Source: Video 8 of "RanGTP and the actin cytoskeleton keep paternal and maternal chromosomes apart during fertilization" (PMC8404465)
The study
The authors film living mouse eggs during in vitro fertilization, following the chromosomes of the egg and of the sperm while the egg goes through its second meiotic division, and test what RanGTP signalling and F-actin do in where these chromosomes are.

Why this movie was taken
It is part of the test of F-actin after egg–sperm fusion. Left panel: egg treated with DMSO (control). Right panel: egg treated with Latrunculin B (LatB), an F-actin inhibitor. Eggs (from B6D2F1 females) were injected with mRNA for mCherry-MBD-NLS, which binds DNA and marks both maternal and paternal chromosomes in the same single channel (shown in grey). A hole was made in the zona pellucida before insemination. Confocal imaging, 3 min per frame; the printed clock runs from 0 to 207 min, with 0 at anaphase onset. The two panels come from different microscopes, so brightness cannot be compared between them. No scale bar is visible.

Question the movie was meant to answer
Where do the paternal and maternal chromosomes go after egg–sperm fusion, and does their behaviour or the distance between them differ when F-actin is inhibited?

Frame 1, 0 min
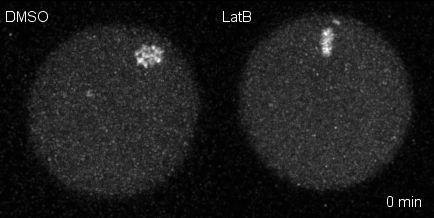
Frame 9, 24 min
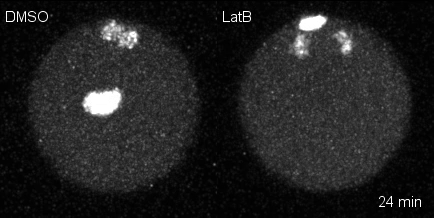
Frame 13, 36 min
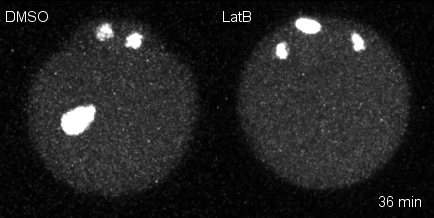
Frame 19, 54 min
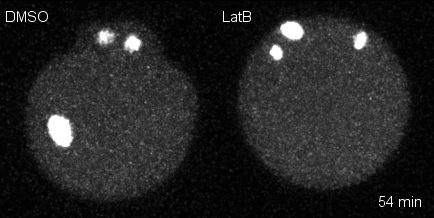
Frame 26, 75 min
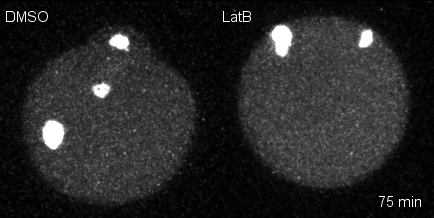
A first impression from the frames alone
The division axis see-saws, and the set that is slightly farther out ends up being the one retained. Seen: at 27-39 min one set lies a little farther from the egg centre. The two are level or reversed at 45 min, and the first set is again slightly outer at 51-57 min. By 63 min it has dropped below its sister, and it then travels inward and is kept. Early position therefore does not predict fate, and the axis seems to hesitate before committing. Known: in activated mouse eggs the parallel spindle must break symmetry before it rotates (PMC8448345). Inference: two competing polarized cortical domains may tug the axis back and forth until one wins. Projection of an axis tilted in depth could mimic small reversals.

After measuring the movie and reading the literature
Egg's dividing chromosomes seem to see-saw before committing
In one of four fertilized mouse eggs that could be measured, the two departing sets of egg chromosomes swapped which looked farther out twice before a final swap kept the initially outer set, but the movie is a flat projection and a swing in depth could produce much of the apparent rocking.

The decisive test cannot be run: depth is not in the released movies, so whether the spindle truly rocked is open.

When a mouse egg finishes its second meiotic division, the spindle first lies along the surface and then turns, so that one sister set goes into the polar body and the other stays. The first reader saw the two sets of the control egg trade places before the turn.

The trade is in the pixels. The set finally kept starts 8.7 px farther out (27 min), is 6.3 px farther in at 45 min, about 3 px farther out at 54-57 min, and sinks for good from 60 min. The LatB pair, fitted by centroids, jitters by 0.27 px and never changes sign. Errors in egg centre keep the swing, and the image angle between the sets shows it without any centre.

It was seen in 1 of 4 eggs with resolved sets. V6 'move away' shows the retained set slightly outer first with one crossover; V6 'center' and V7 have the extruded set outer from the start. V2 is unresolved at the key time.

The meaning is unclear. The movie is a maximum projection of 3 um sections. The plate is first seen face-on, so the spindle began roughly along the viewing axis. The projected distance between sets grows to 34 px and shrinks to 25 px as the order reverses (r = -0.81, 11 dependent frames). Unless the spindle shortened, the axis swung about 45 degrees or more in depth. With the site perhaps 14-21 degrees off the image plane (assumed), such a swing alone moves one set up and the other down by several pixels. Against this, a strict no-tilt model misses by 2 px rms and is poor at 45 and 51-57 min, so some true tilt, changing elevation or changing length is needed. A projected depth swing is my leading reading (0.6); a cortex-driven 3D see-saw gets 0.2. The proposed tug between cortical domains is untested here: there is no cortical marker.

I found no report of it in the source paper: Fig 7B skips these minutes, Fig 7C plots sperm-to-maternal distance, and Figs 1, 6, 8, S1 and S2 do not plot the sister axis.

The general phenomenon is known. PMC8448345 tracked oocytes in 3D (control n = 70), found stochastic symmetry breaking and later rotation in more symmetric eggs, with the extruded set closer to the cortex early in 76.4%. Early position therefore biases fate, and this egg at best belongs to the minority. Only a repeated hesitation, in one egg and in projection, would be new.

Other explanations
1) True 3D see-saw driven by two competing cortical domains (the first reader's inference): about 0.2, shared with its mechanism untested. For: residual above noise in the no-tilt model; PMC8448345 describes outward pull on both sets and an unstable parallel spindle. Against: no cortical marker and no z here; reversal tied to projected length; 0 of 3 other resolved eggs.
2) True but passive rocking from the growing bulge (apex height 6 to 15 px over 45-57 min) or spindle fluctuation: about 0.15. Not separable without 3D.
3) Whole-egg roll: a possible contributor to the best explanation. In-plane roll is unlikely, because the maternal midpoint keeps its bearing over 39-45 min and the paternal long axis turns the other way. Out-of-plane roll cannot be excluded.
4) Noise, centre error, repeated frames or swapped labels: under 0.05.

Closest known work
PMC8448345 (opened; passages read): activated mouse oocytes, 3D tracking, control n = 70. Same event: a parallel, unstable spindle, two protrusions, stochastic rotation that starts later when the sets are more symmetric; which set is lost is not predetermined. In 76.4% the extruded set was closer to the cortex early, so roughly a quarter did not follow that order. This counters 'early position does not predict fate' as a general claim: it is a bias. What is left as new: a repeated order reversal before commitment, in a fertilized egg, n = 1 and in projection only. I found no such reversal in the passages I read; they fit a logistic curve to manually selected rotation points, which would smooth hesitation.
PMC3179692 (opened; passages read): cap protrusion plus midzone furrow rotate the spindle; no reversal found in those passages.
PMC6168559, PMC6680117, PMC2746308: seen in search listings only, not opened.

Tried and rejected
Single-threshold segmentation merged the sets at 60-63 min; replaced by a weighted two-cluster fit with carried identity. LatB pair used as a stability control only: different microscope and F-actin blocked, so it measures noise, not normal rotation. Brightness as a depth measure rejected: set B saturates. Paternal body as a roll marker rejected: it moves and reshapes on its own. Strict no-tilt projection model rejected as a complete account (rms 1.9-2.0 px), kept as a likely main contributor. V2 as a fourth comparison egg rejected: sets unresolved at the key time. 'Early position does not predict fate' rejected as a generalization: retained set outer first in 2 of 4 eggs here, too few to say, against a 76.4% bias the other way in PMC8448345.

